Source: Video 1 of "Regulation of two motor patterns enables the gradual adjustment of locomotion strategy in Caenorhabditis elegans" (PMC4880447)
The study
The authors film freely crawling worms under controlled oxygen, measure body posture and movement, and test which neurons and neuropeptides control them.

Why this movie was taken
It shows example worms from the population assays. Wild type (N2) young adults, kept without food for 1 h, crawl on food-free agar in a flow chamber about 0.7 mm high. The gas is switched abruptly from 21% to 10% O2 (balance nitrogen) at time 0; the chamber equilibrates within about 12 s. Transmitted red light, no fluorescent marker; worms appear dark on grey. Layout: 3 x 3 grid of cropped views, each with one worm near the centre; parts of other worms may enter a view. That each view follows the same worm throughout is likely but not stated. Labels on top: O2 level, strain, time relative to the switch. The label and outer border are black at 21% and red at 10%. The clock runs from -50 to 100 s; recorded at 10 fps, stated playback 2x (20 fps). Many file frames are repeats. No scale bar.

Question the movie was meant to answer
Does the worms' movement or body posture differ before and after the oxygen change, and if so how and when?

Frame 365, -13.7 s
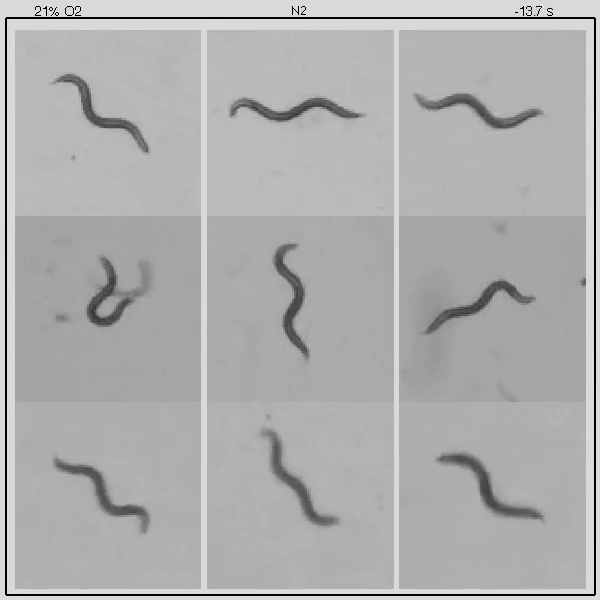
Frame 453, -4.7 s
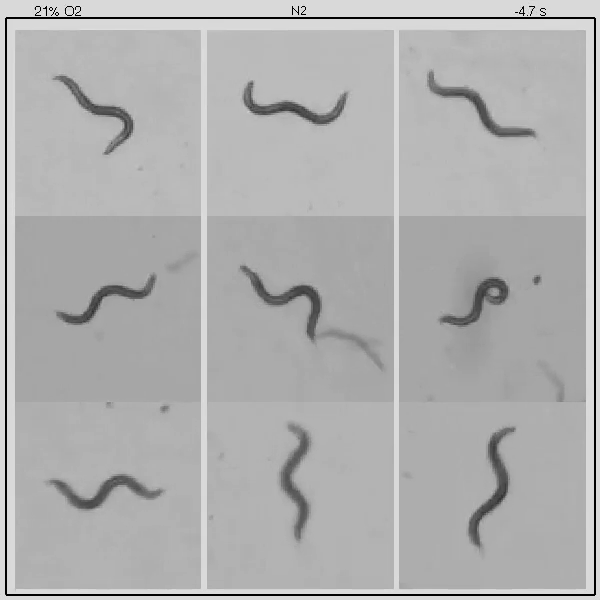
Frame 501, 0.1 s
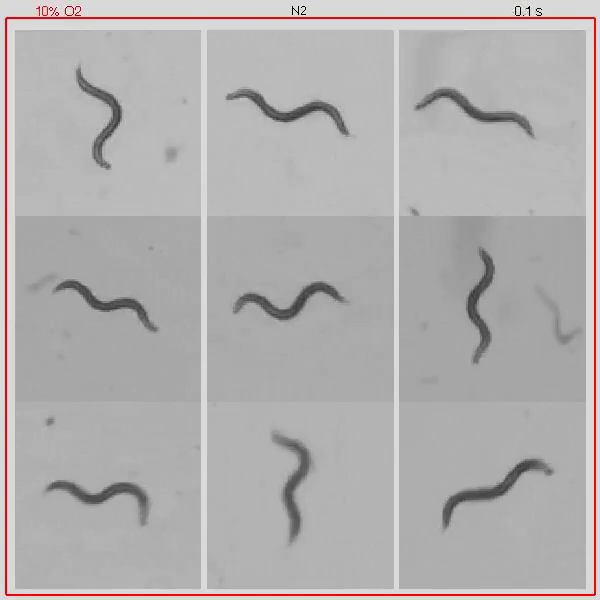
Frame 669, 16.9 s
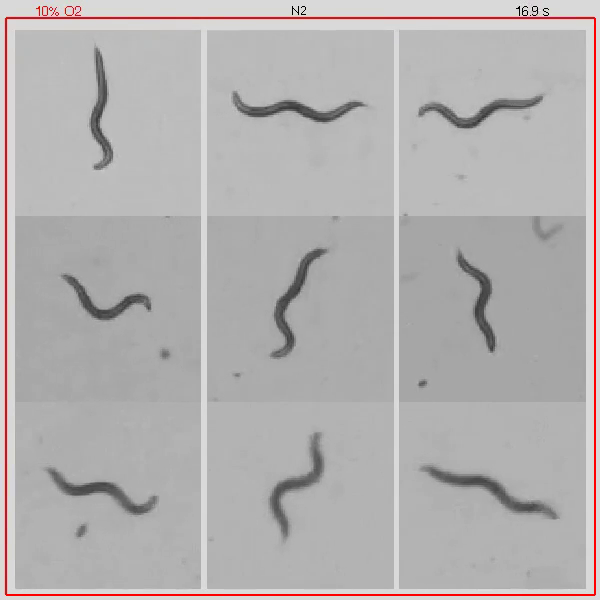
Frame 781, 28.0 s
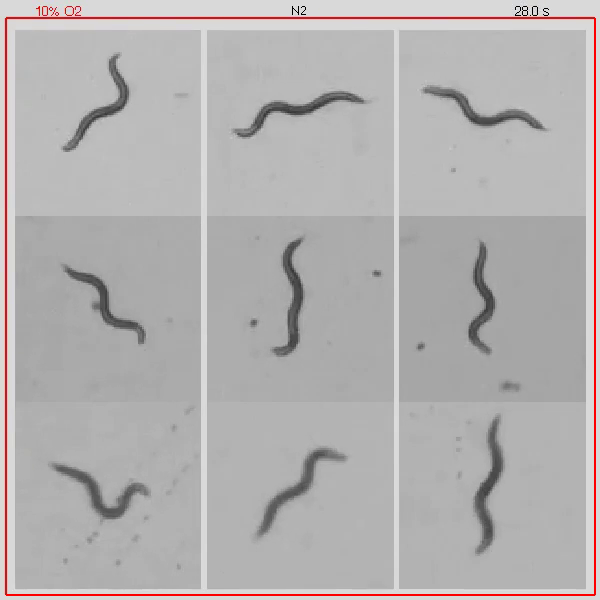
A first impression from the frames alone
Slowing starts at 3-5 s and is deepest early, then partly relaxes at constant low oxygen. Frames and notes: all nine worms slow within about 2 s of one another, before the 12 s equilibration, average under 0.1 body lengths per second to 17 s, then rise slowly to about 0.19 by 80-96 s. Inference: this resembles a phasic response to the rate of oxygen fall followed by a weaker tonic effect. It could reflect transient and sustained oxygen sensors, or a fast synaptic stop followed by slower peptide modulation. The near-synchrony argues against chance pauses.

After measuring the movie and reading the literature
Worms slow together when oxygen drops, then recover
About three to five seconds after oxygen falls from 21% to 10%, all nine filmed worms slow almost together, some to a halt, and their average speed then partly returns although oxygen stays low, as the authors' own averaged speed plot already shows.

The movie contains no sham switch, ramp or sensor-ablated worm, so it cannot test the proposed mechanism. Nor is 'deepest early' true of most individuals: the slowest four-second stretch begins within 8 s of the switch in only 4 of 9 worms, or 3 of 9 counting forward movement alone.

What is seen is a prompt, shared braking. All 9 of 9 worms cross half of their earlier speed between 3.2 and 5.0 s. Mean body-wave speed falls from 0.28 to 0.07 body lengths per second at 4-6 s, and debris drifting past the worms slows equally, so the worms truly slow over the ground. Near-stationary frames rise from 2% to 54%. None of 5000 time-shuffled versions reaches a group minimum as low. Afterwards 9 of 9 worms are faster at 17-35 s than at 4-8 s (p=0.004), also forward-only. The rest is weaker: rebound within 8-17 s is 7 of 9 (p=0.07), or 6 of 9 forward-only (p=0.25), and the late climb is 6 of 9 (p=0.07) or 7 of 9 forward-only. The only other movie, one worm, brakes at the same time but stays slow to 23 s. Part of the average's shape is therefore worms stopping together and later pausing separately.

The cause is inferred from the paper. Worms lacking BAG (and ASG) barely slow, which argues against an air jolt or energy shortage. A slow ramp changes undulation amplitude without the sharp dip of a step, as a rate-sensitive response would predict, but ramp speed is not plotted. AVK-ablated worms keep a speed dip with almost no undulation dip, so amplitude is a poor stand-in for speed. Worms in the DVA imaging set stay on a low plateau rather than rebounding. I put a rate-driven early component at about 50% and two separable components at about 30%; one adapting response fits as well.

The finding is already in print. Figure 1A of the source plots this speed curve from 36 assays, and the text calls the slowing transient and credits earlier work. The nearest other paper I opened, PMC3650002, takes 4-8 s as the minimum after the same oxygen step and assigns downshift slowing to BAG. The original 2009 report could not be read. What is left is per-worm timing in nine chosen examples. A sham switch, ramp speed, and separate early and late measurements in BAG-ablated worms would be sensible but routine.

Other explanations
1. One adapting response without separate channels: fits Fig 1A and the movie equally well; about 45%; not distinguished.
2. Loss of synchrony: worms stop together, then pause at different times. For: slowest stretch is late in 5 of 9. Against: 9 of 9 are individually faster at 17-35 s than 4-8 s. Contributes; about 50% that it explains much of the average's shape.
3. Mechanical jolt at the gas switch. For: synchronous, no sham switch shown. Against: weak response in BAG-ablated worms under the same protocol; 3-5 s delay. Methods state 25 ml/min for the 21% gas; constancy after the switch is implied, not stated. About 6%.
4. Energy shortage. Against: starts before equilibration, average recovers at constant 10%, BAG dependence. About 1%.
5. Chance pauses. 0 of 5000 shuffles. Under 1%.
6. URX/AQR/PQR setting the late level: untested; PMC3650002 assigns downshift slowing to BAG and upshift to URX.

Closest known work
Nearest opened besides the source: PMC3650002 (EGL-13/SoxD, 2013; text passages opened, a check, figure not seen). Same 21-to-10% switch, 1 h-starved worms, 1-s binned forward speed; minimum taken at 4-8 s after the stimulus; BAG assigned to downshift slowing; egl-13(ku194) mutants do not slow. Differs: 60 mm chamber, 100 ml/min, question is cell fate. 
PMC4880447 (source, opened): same data type and plot.
What is left as new: only per-worm timing in nine example worms (common onset, unequal depth and recovery), a descriptive detail.
PMC2760494 (my guess at the id of Zimmer 2009): not available, not read. PMC6736843 (RIS stop neuron): word search only, no oxygen link found in text. PMC3115024, PMC4440410: search abstracts only, related sensors.

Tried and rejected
First surrogate excluded part of the dip; replaced. Signed direction in a check is unreliable because head/tail labels flip across omega turns; replaced by speed irrespective of direction and by forward-only speed oriented per segment (one short late segment of worm 8 is only 54% forward, so its orientation is unsure). Row difference in late recovery: dropped as a claim, 3 chosen worms per row and unknown assay identity. Sham switch, ramp speed, early/late BAG data: cannot be run. Sampled decoded frames contain no identical neighbours.

